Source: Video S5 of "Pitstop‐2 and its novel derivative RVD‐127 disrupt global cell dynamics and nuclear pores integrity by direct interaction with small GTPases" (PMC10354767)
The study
Pitstop-2 is a small molecule introduced as an inhibitor of clathrin-mediated endocytosis. The authors made a fluorescent derivative, RVD-127, and use both compounds to look for protein targets other than clathrin and to test their effects on cells.

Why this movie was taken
It is the RVD-127 member of a set of three time-lapses (the others use the solvent DMSO and Pitstop-2). Living cultured human endothelial cells (EA.hy926) are filmed by differential interference contrast (DIC), in grey, with no fluorescent marker. Single panel. The protocol is 30 min untreated, 30 min in 50 µM RVD-127, then 30 min after wash-out. Cells were put in serum-free, antibiotic-free medium 1 h before imaging; the wash-out medium contains serum and antibiotics. One image every 30 s; 181 frames, about 90 min in all. A printed label reads "RVD-127 washout" in the last frame; the first frame has none. No scale is given.

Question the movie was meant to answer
Does cell movement, including at the cell edges, differ between the untreated, RVD-127 and wash-out periods, and if so how?

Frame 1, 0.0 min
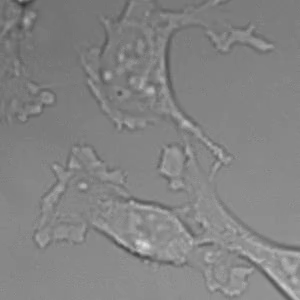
These are sparsely plated EA.hy926 endothelial cells, which crawl by coupling edge protrusion to adhesion and contraction. In crawling cells generally, Rac and Arp2/3 drive branched actin growth that pushes out thin lamellipodia; integrin adhesions hold those sheets to the substrate, and myosin II pulls the body and rear along. Membrane and integrin traffic, partly clathrin-dependent, helps recycle the edge. RVD-127, derived from a proposed clathrin inhibitor, will test whether this machinery keeps running and whether it recovers after wash-out. A change in motility would not by itself identify clathrin as the target, since actin regulators or other proteins could be hit.

The cells are still untreated, though already serum-starved for about an hour, and they look spread, adherent and equipped for migration. The lower cell is polarised: its thick, vesicle-containing body tapers into a flat, fan-like front with several angular lamellipodial lobes. Its neighbours carry ruffled or lobed sheets at the ends of long processes, while their smooth, concave sides suggest contractile tension strung between adhesion sites. DIC reports gradients in optical thickness, so it reveals these edges and granules but not actin or clathrin. One frame cannot show which lobes are advancing or retracting; the next 30 minutes provide that baseline.

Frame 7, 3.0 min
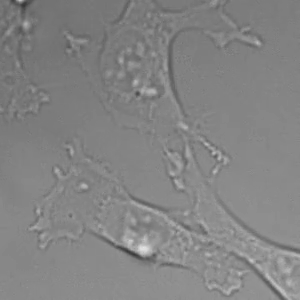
The untreated cells remodel their margins within minutes while their bodies hardly travel, so the protrusive machinery is clearly running before drug. The upper cell thins the raised rim along its free side and, from about 1.5 min, pushes a narrow process with a branched tip outward; local actin assembly probably drives this. The lower cell exchanges its broad angular lobes for a thinner, spiky margin that keeps roughly the same reach, as expected if ruffles flatten or draw back between adhesion points. The paddle between the cells collapses from a smooth sheet to a wrinkled strip, showing that retraction runs alongside protrusion.

The lower cell also spreads at its blunt end: its steep border flattens into a granular sheet that now looks continuous with the nearby lobed fan, so that fan may be its own rather than a neighbour's. A small focus shift could add to the overall softening, but not to the new process or the collapsing paddle.

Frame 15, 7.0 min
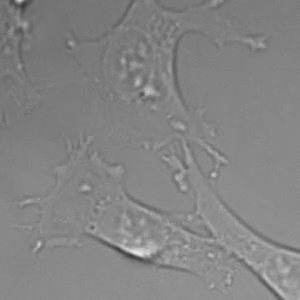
Still untreated, the lower cell switches its leading edge from sheet to spikes, while its body stays almost in place. A rounded lobe swells at the top of its fan by 4.5 min and splits into narrow fingers by 6.5 min, as a small ruffle rises on the adjoining shoulder. Along the outer front, spikes emerge from about 5 min and reach beyond the old margin. They therefore look like filopodia, probably built by bundled actin, rather than only retraction fibres left by a receding edge.

A small vesicle-like body moves from the lamella to the thick cell body, fastest after 5 min, then stops there. It is probably a macropinosome carried inward by actin flow or motors, and is much too large to be a single clathrin-coated vesicle.

The upper cell condenses its branched process tip into a knob and withdraws a lobe from its forked arm, so retraction remains part of the baseline.

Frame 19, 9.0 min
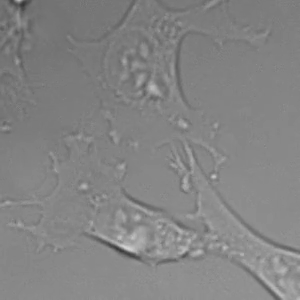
Still untreated, the lower cell abruptly pulls in its blunt end, with most of the recoil between 7.5 and 8.0 min. The granular sheet there wrinkles, its outer margin disappears, and by 9.0 min the end is a steep, thick border packed with granules. Such a quick collapse suggests adhesions giving way under existing myosin tension. A pointed corner on the new border and beaded material bridging to the neighbour's arm probably mark surviving attachments. The sheet's withdrawal with the body supports the earlier suggestion that it belonged to this cell.

At the opposite end, the cell lengthens one outer spike and remodels other spikes into scalloped membrane, as if branched actin were filling in between bundles. Its nucleus shifts toward this front by about a seventh of its diameter between 7.5 and 9.0 min, faster than before the rear let go. Front growth paired with rear retraction is therefore the start of a crawling step, in which releasing the rear probably lets tension draw the body forward.

The upper cell's knobbed tip and forked arm thin and flatten, the arm mainly after 8.5 min. Baseline motility is therefore episodic, so a brief quiet or active spell under drug would mean little.

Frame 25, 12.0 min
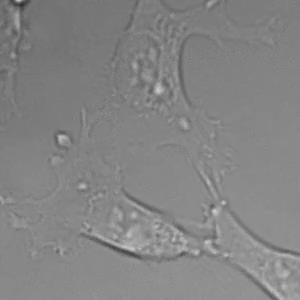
Still untreated, the right-hand neighbour withdraws the arm it had extended toward the upper cell. From about 10.0 min its broad end narrows to a straight strand, the thicker arm draws back toward its body, and the fingers and wrinkled paddle beside it crumple into a beaded knot. The strand is probably a retraction fibre, held at its far end by surviving adhesions while myosin pulls in the rest. The upper cell meanwhile spreads its process into a thin, spiky sheet alongside the retreating arm.

The upper cell also pulls in its opposite corner, which shrinks to a thin fibre by 11.0 min and is gone by 12.0 min. Its nucleus shifts slightly away from that side, a small body movement that follows the lost anchorage.

The lower cell blurs its outer spikes into ruffled membrane and swells a rounded knob, either a folded ruffle or a bleb, at the top of its fan. At its blunt end, the bridge to the neighbour narrows as a gap opens beside it.

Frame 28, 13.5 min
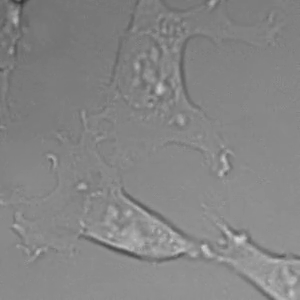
Still untreated, the right-hand neighbour loses its link to the upper cell and recoils. The strand holds through 12.5 min and is gone by 13.0 min, while the neighbour's knotted tip jumps back toward its body and thickens, trailing faint fibres. Its body contents shift the same way. This fast release supports the idea that myosin tension was loading the strand. Either the strand or its far attachment failed, too quickly to resolve at 30 s intervals; since the strand reached the upper cell's process, the anchor may have been that cell as well as the substrate.

The upper cell gathers its spiky sheet into a pointed tip as the link fails, then folds it into a thick ruffle by 13.5 min, perhaps because actin assembly continues where adhesion is weak.

The lower cell resorbs the knob on its fan within a minute, compatible with either a bleb or a folding ruffle, and raises fresh ruffles along its front. Its beaded bridge to the neighbour survives.

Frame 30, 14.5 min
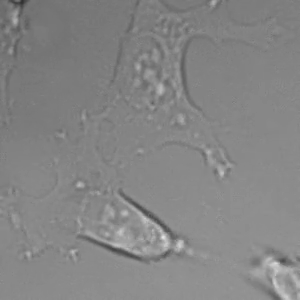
The lower cell and its right-hand neighbour lose their last thick link, and both recoil from it in opposite directions. The beaded bridge holds through 14.0 min. By 14.5 min only a faint fibre trails from a knob on the lower cell, whose tapered end has rounded into a steep, granule-packed border. The neighbour jumps back farther, becoming thick and blurred, probably because it has rounded up out of focus. Opposed recoil suggests that both cells were pulling on a shared connection, which could have failed at a cell-cell junction or in the thin bridge. The neighbour had already lost its other arm, so more load may have fallen here.

The lower cell's front stays spread, with some ruffles flattening, so its rear shortens without a matching advance. The upper cell unfolds its thick ruffle into a scalloped sheet at 14.0 min, then narrows it to a two-pointed tip. All this precedes drug, so sudden detachment and rounding belong to the baseline.

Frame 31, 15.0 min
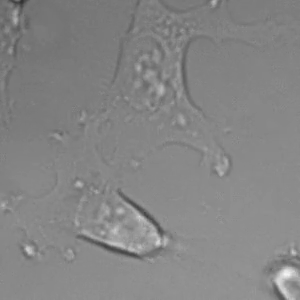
Still untreated, the lower cell and its right-hand neighbour keep shortening after their link failed, so the recoil outlasts the break. Both had probably stored elastic tension, with myosin II taking up the slack afterward. The lower cell draws its blunt end farther in and mostly absorbs the knob left from the bridge, leaving a small stub and faint trailing fibres. Its granules shift slightly toward the fan, so losing the rear anchorage now moves the body contents a little forward. The neighbour pulls back farther than the lower cell and shows a smooth, steep, strongly contrasted border, which supports the earlier reading that it had rounded up.

At the lower cell's front, two small spiky ruffles on the outer margin become rounded knobs, either curled ruffles or small blebs pushed out by pressure from the contracting body. The upper cell folds its two-pointed tip into a curved, blunt ruffle without extending it, probably continued actin assembly with little adhesion.

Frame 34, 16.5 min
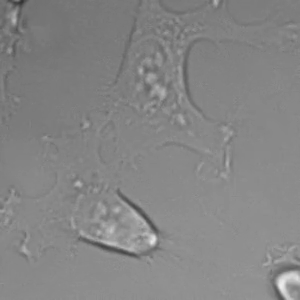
The cells turn from recoil to re-spreading where some links had failed, which shows that contraction did not shut down protrusion. The right-hand neighbour, still rounded, pushes a jagged ruffle from its steep border by 15.5 min and widens it into a branched, lacy sheet by 16.5 min, probably Rac- and Arp2/3-driven. The upper cell unrolls its blunt ruffle into a spiky fringe, flattens it to a barely visible lamella at 16.0 min, then raises a straight ridge along the new, broader margin. Probably the sheet gained some adhesion before its edge lifted again.

The lower cell absorbs the bridge stub and draws its blunt end slightly farther in, leaving a fan of fine fibres, probably retraction fibres. Its nucleus still slides toward the fan, more slowly than just after the break. At its front, the rounded knobs open into spiky, scalloped membrane within 30 s, which favours curled ruffles over blebs. The upper cell also pulls its free side into a straighter, taut edge. Before drug, then, an edge can restart protrusion within about two minutes of detaching, as in the neighbour and the upper cell, but this is not universal: the lower cell's blunt end has not yet re-spread.

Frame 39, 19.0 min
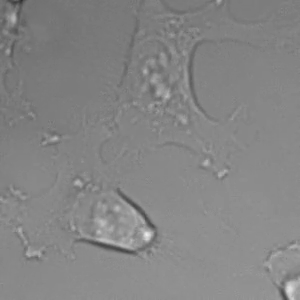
Still untreated, the upper cell now makes a small coordinated step toward the side where it has re-spread. Its nucleus, its concave side edge and its opposite free edge all shift that way, while the lower cell's blunt end moves slightly the other way, so stage drift is not the cause. New adhesions under the process probably let myosin pull the body after it. The process keeps cycling: its straight ridge folds into a thick ruffle by 17.0 min, disperses, rises again at 18.0 min and curls into two knobs by 19.0 min. Spikes beside it fan outward.

The right-hand neighbour fills its lacy ruffle into a smooth sheet with a scalloped rim, mostly from 18.0 min, as its thick body draws back from it. Branched actin probably closed the gaps.

The lower cell keeps remaking its front ruffles, with little net advance, and its trailing fibres fade to a short fringe around the blunt end.

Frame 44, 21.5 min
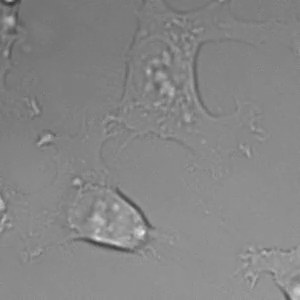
The right-hand neighbour now re-spreads into the space it vacated. It opens its scalloped sheet by 19.5 min, sends out a pointed tip at 20.0 min, then widens the margin into a branched, spiky front well beyond its 19.0 min edge, probably by actin assembly holding on through new adhesions. Recoil was therefore a reversible phase of baseline movement.

The upper cell continues its small step: its nucleus and both side edges shift farther toward the spreading process. The process loses its two knobs by 19.5 min, while a ridge beside them condenses into a bright knob at 20.0 min and flattens within 30 s. Fresh ruffles then rise along a broader margin, so folding and flattening accompany net spreading here.

The lower cell draws its blunt end slightly toward its fan, opposite to the upper cell's step, while a faint fringe appears beyond the blunt border, perhaps tentative re-spreading. One front ruffle curls, unfolds and flattens as others thicken near the top of the fan. The cells are still untreated.

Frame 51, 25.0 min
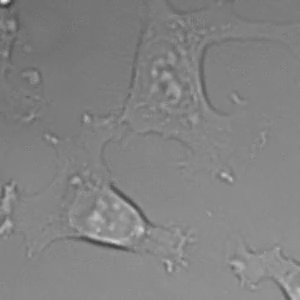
The lower cell rebuilds a lamella where its rear had collapsed, which confirms the tentative re-spreading seen earlier. Fine spikes lengthen from its blunt end by 22.5 min and fold into ruffles at 23.0 min. By 24.0 min a smooth sheet joins them to the body, and it keeps a ruffled rim through 25.0 min. Branched actin probably filled in between the spikes while new adhesions held the sheet. At its opposite end, a corner of the fan curls into a rounded lobe by 23.0 min and is flat by 24.0 min, leaving a pointed corner and a concave, taut margin. Protrusion at both ends, with little body movement, suggests weak or shifting polarity.

The upper cell continues its step toward its spreading process: nucleus and both side edges move that way, faster after 23.0 min. Ruffles there rise and flatten repeatedly, probably folding where adhesion is poor. The right-hand neighbour creeps slightly farther out, curling its tip into a knob. This renewed spreading is still pre-drug baseline.

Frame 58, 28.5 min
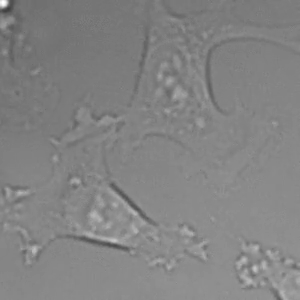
Still untreated, the lower cell spreads at both ends and flattens its thick body. Its rebuilt blunt-end lamella ruffles all round its rim and pushes a spiky lobe well past the 25.0 min edge. The steep borders at both ends of the body soften, probably because new adhesions let the cell pull its contents into a thinner layer, while the side edges stay taut. The fan's pointed corner turns into a ruffled knob by 27.0 min. Between the fan and the upper cell's corner, a small ruffle flattens by 26.0 min, then a long fold rises by 27.0 min and widens; which cell owns it is unclear where they overlap.

The upper cell keeps stepping toward its process, which loses its raised ruffles by 27.0 min and extends as a broad, thin lamella, probably better adhered.

The right-hand neighbour stops advancing: its smooth sheet becomes crowded with knobs, mainly from 25.5 to 27.5 min, and draws back slightly. These could be curled ruffles or blebs. Baseline edge activity is therefore high just before the scheduled drug addition.

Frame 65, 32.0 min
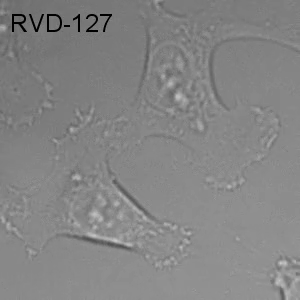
Within one to two minutes of RVD-127 addition, marked at 30.0 min, the cells begin to lose their ruffling together, but the slowing is still partial. Between 31 and 32 min the cells change their outlines about 60% as much per 30 s as in the ten minutes before drug. The upper cell's lamella holds its outline and its rim becomes a string of small folds, instead of rising and flattening as before. The lower cell's blunt end exchanges its long spikes for a short, beaded rim and draws in slightly, while its fan grows quieter. The long fold near the upper cell flattens between 30.0 and 31.0 min. The upper cell's nucleus, which had crept steadily toward its lamella, almost stops after about 30.5 min.

The upper cell keeps its spread lamella, so slowed edge turnover need not mean detachment. The right-hand neighbour had begun to narrow before addition and was already trailing fibres by 29.5-30 min; its retraction speeds up at 31.5 min, so the drug may have hastened a withdrawal that it did not start.

This speed points to a fairly direct effect on actin or membrane dynamics, rather than gradual depletion of recycled membrane. Medium exchange alone is a poor explanation: in the companion DMSO film, a cell keeps reshaping its edge through the same step. A focus change probably sharpens the granules and rims here.

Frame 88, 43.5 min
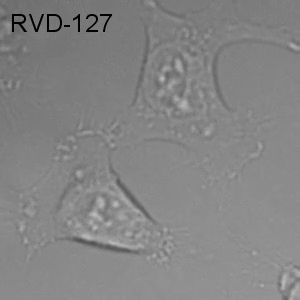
Under RVD-127 the cells lose ground steadily and do not regain it, as if protrusion has stopped while contraction continues. Edge change falls to about a fifth of the baseline rate by 33-35 min and to a few percent after 38 min, so the arrest takes about ten minutes to become nearly complete. The lower cell draws in its blunt end, mostly by 38 min, and the beaded rim gathers into a knot of knobs trailing fine fibres, probably retraction fibres on surviving adhesions. Its fan also creeps inward, the spiky top collapsing into a static beaded ridge. A steep shoulder forms where the body meets the fan, suggesting that the body is thickening.

The upper cell's lamella, still spread at 32 min, gives way mainly after 38 min and leaves radial fibres, so its earlier stillness only delayed withdrawal. The cell on the fan's far side withdraws almost out of view, and the right-hand neighbour shrinks slightly farther.

Before drug, collapsed edges re-spread after anything from one to about nine minutes; here, 11.5 minutes bring no clear new sheet in any cell. Nuclei barely move and the side edges stay taut, so tension probably persists. Blocked actin assembly would fit, but impaired trafficking or general stress could too. Pitstop-2, the parent compound, makes surface membrane proteins immobile in HeLa cells (PMC3448704), so a stiffened or frozen membrane is another possibility.

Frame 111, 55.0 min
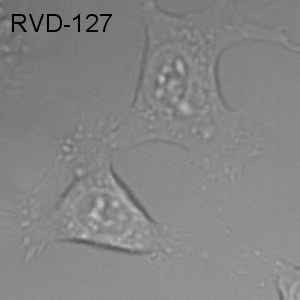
The cells settle from slow withdrawal into near-standstill under RVD-127: both nuclei and the taut side edges hardly move in 11.5 minutes, and no broad ruffling sheet forms. What changes is mostly breakdown of old edge structures. The lower cell's beaded ridge at the top of its fan breaks into separate granules, mainly by 49 min, and the knobs at its blunt end shrink to a low fringe with fine fibres. The upper cell's last curled rim fades between about 47.5 and 51 min, leaving a faint, fibrous margin. Probably the folded membrane is flattening or being resorbed without actin assembly to renew it.

Shortening has slowed too, so contraction may now be balanced by surviving adhesions, or may itself be weakened. Movement is not wholly abolished: the right-hand neighbour loses its thick, folded look and reaches slightly outward at a corner, mostly after 51 min, which could be passive flattening or weak re-spreading. Cell outlines and nuclei persist, arguing against gross lysis but not against stress.

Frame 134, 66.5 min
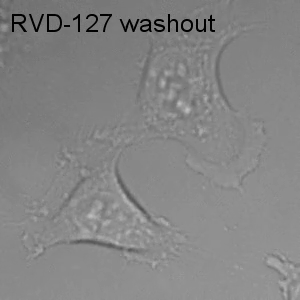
The cells restart protrusion within two minutes of RVD-127 wash-out, marked at 60.0 min, so the block is reversible and the edge machinery survived it. They stay almost still through 59 min and show no clear new sheet at 61.0 min. By 61.5 min the lower cell pushes a thin, rounded sheet from its blunt end, and by 62.0 min another from a corner of its fan; by 66.5 min these have become ruffled, spiky margins. Membrane also lifts where the top of the fan meets the upper cell. The right-hand neighbour raises a smooth sheet by 62.5-63 min, draws it to a point by 64.0 min, then folds it into thick ruffles. The upper cell follows later: a faint lamella emerges at about 63.5-64.5 min and passes its old fibrous margin with a scalloped rim by 66.5 min, while its opposite arm thins and draws back.

Rac- and Arp2/3-driven actin assembly probably resumes as drug leaves, too fast to need much new protein synthesis. The returning serum could also stimulate ruffling, but the cell in the DMSO film shows no such burst at its wash-out, so drug removal is the likelier main cause. Edge change recovers to only about a quarter to two fifths of its untreated rate. The lower cell's body flattens and granules appear near its blunt end, perhaps resumed uptake, though focus also shifted.

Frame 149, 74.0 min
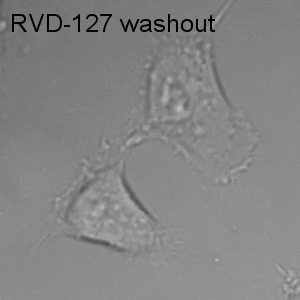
After its early burst of protrusion, the wash-out response turns into contraction: all three visible cells pull in, and the recovered spreading is not yet stable. The lower cell retracts its fan's far corner mainly between 68 and 71.5 min, leaving thin fibres, probably retraction fibres on surviving adhesions. The rest of the fan then gathers against the body, whose shoulder becomes long and steep, while the new blunt-end ruffles shrink to a fringe of spikes. The right-hand neighbour loses its thick sheet and recoils, trailing fine fibres.

The upper cell withdraws its far arm to a taut strand, straightening its concave side. Its lamella stays broad but draws back slightly, raising ruffles and knobs along the rim, mostly after 70 min.

Myosin II probably outpulls new adhesions. Returning serum could add to this through RhoA, as in other serum-starved cells. Unlike under drug, the upper cell's edge keeps remodelling during retraction, so protrusive activity has not simply shut off again.

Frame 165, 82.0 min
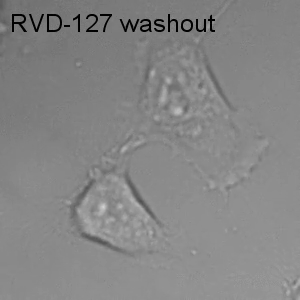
The cells now diverge in wash-out: the upper cell turns contraction back into spreading, while the lower cell keeps rounding up. The upper cell raises a long fold along its lamella's concave side by 75.5 min, flattens it by 79.5 min, then pushes a smooth sheet with a low scalloped rim past its 74.0 min margin. Probably actin assembly continues there and the sheet has gained adhesion. A small ruffle also appears at its upper free corner, while the strand of its far arm thins, as if that end is being unloaded.

The lower cell gradually draws in what remains of its fan, leaving a smooth, steep border. Its body shifts slightly toward the blunt end, but that fringe shrinks too, so this is contraction more than crawling. Membrane knobs persist along its link with the upper cell, which holds. The right-hand neighbour withdraws farther.

Recovery is therefore real but uneven: edge dynamics have returned, whereas stable spreading has not returned in every cell. Persistent myosin tension, serum or residual drug could each contribute.

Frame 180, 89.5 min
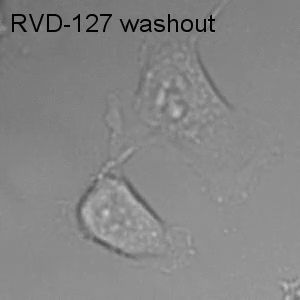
The lower cell now joins the recovery, building a new front at its blunt end while its former fan side stays contracted, so its polarity appears to be reversing. From about 84.5 min the fringe there fills into a thin sheet, and by 89.5 min it is a lobed, ruffled lamella. The rounded rear border and the nuclear region shift slightly toward it, so what looked mostly like contraction at 82.0 min may be turning into a crawling step. The cell's knobs disappear as its link to the upper cell tightens into a thin, straight strand, probably under myosin tension.

The upper cell spreads its lamella farther and thinner, losing its ruffled rim as adhesion probably improves. Beside the link it extends a faint sheet that rises into a folded lobe after 88.0 min. The right-hand neighbour remains withdrawn.

Edge protrusion thus runs at baseline, largely stops in RVD-127 and returns unevenly after wash-out. That supports a reversible block, but does not identify clathrin as the target, and serum may contribute to recovery.

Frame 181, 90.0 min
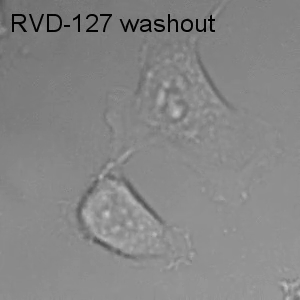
In the last 30 s of wash-out, the upper and lower cells remodel two short stretches of margin about as briskly as active edges did before drug, while their bodies stay almost still and the rest of their outline is quiet. The upper cell unfolds the lobe beside the link into a broad, thin sheet with a wavy rim. The outer margin holds its reach, so the fold probably settled onto the substrate rather than being withdrawn. The lower cell flattens the looped ruffle on its new lamella and raises a branched, jagged one along the adjoining rim, with little net advance. Local actin assembly probably shifted along the front, with membrane folding up where adhesion is still weak.

The taut link and the lower cell's steep rear persist, so contractile tension probably does too. Such turnover within one frame interval was almost absent in RVD-127 after the first ten minutes, which strengthens the case for restored edge dynamics. The restoration is local, since the whole field still changes less than half as much as before drug. It is too brief to show whether the lower cell completes its polarity reversal.

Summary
These endothelial cells move by balancing edge protrusion, probably driven by Rac and Arp2/3, against adhesion and myosin tension. Before drug (0–30 min) they ruffle and reshape almost every 30 s. Links between cells snap at 13–14.5 min and both partners recoil, then new sheets grow where edges had collapsed (15.5–25 min). Both bodies travel: the upper nucleus moves toward its spreading process, mostly after 9 min, and the lower nucleus moves toward its fan, fastest as its rear lets go (7.5–9 and 14–16 min).

Within one to two minutes of RVD-127 addition, ruffling begins to fall away in several cells. Edge change drops to about a fifth of baseline by 33–35 min and below 1% after 43 min. Margins withdraw slowly and without recovery until about 43.5 min, and the cells nearly stand still to the end of treatment. Taut side edges and intact nuclei persist, so protrusion probably fails while some contraction and adhesion continue.

After wash-out, sheets reappear from 61.5 min. Contraction dominates around 68–74 min. The upper cell then re-spreads, and from about 84.5 min the lower cell builds a front at its blunt end while its former fan side stays contracted.

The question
Yes, movement differs between the periods. Edges protrude and retract continually when untreated, almost stop protruding in RVD-127 while old margins withdraw, and become active again within two minutes of wash-out. Recovery is partial: edge change is about a quarter of baseline at 62–74 min, about a tenth at 74–88 min, and over a third in the last two minutes. Some of that shortfall may be time or flattening, because edge change also declines in the DMSO film. Whole-cell movement follows: each nucleus travels nearly one nuclear diameter in 28.5 untreated minutes, about a tenth of that in drug, and about a quarter of it after wash-out.

The companion films act as controls. In DMSO the cell keeps ruffling and its nucleus travels more than its own diameter during exposure, and wash-out brings no burst, so neither medium exchange nor returning serum readily explains the arrest and rebound. Pitstop-2 gives a similar drop, withdrawal and rebound. Each film follows only one or a few cells. The movie cannot identify the target; Pitstop-2 blocks transferrin uptake even in cells whose clathrin lacks the binding site it was designed for (PMC4021354).

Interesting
1. Ruffling starts to slow within one to two minutes, but the arrest takes about ten minutes to become nearly complete (30–43 min). The early onset suggests a fairly direct effect on actin regulation or membrane dynamics rather than slow loss of recycled membrane. Pitstop-2 also makes surface proteins immobile in HeLa cells (PMC3448704), so a frozen membrane is a rival explanation. Confidence that the drug causes it is good; confidence in the mechanism is low. Test: image Lifeact and a Rac sensor at 1–2 s intervals, with photobleaching of a membrane protein, in normal and clathrin-depleted cells.

2. Protrusion and contraction seem to separate under drug: edges withdraw, yet concave sides stay taut (32–55 min). The drug may spare myosin tension. The retained shape is clear, but the force is inferred. Test: traction microscopy or laser cutting of taut edges, with and without blebbistatin.

3. Wash-out brings a protrusive burst, then contraction, and the lower cell's new front opposes its contracted fan (61.5–90 min). In the Pitstop-2 film the cell also ends with its front on a different side from before drug. Polarity reset by the pause, or serum acting on previously arrested cells through RhoA, could explain this. The sequence is clear, but confidence in its cause is low with so few cells. Test: wash out with and without serum, using RhoA and Rac sensors in many cells.

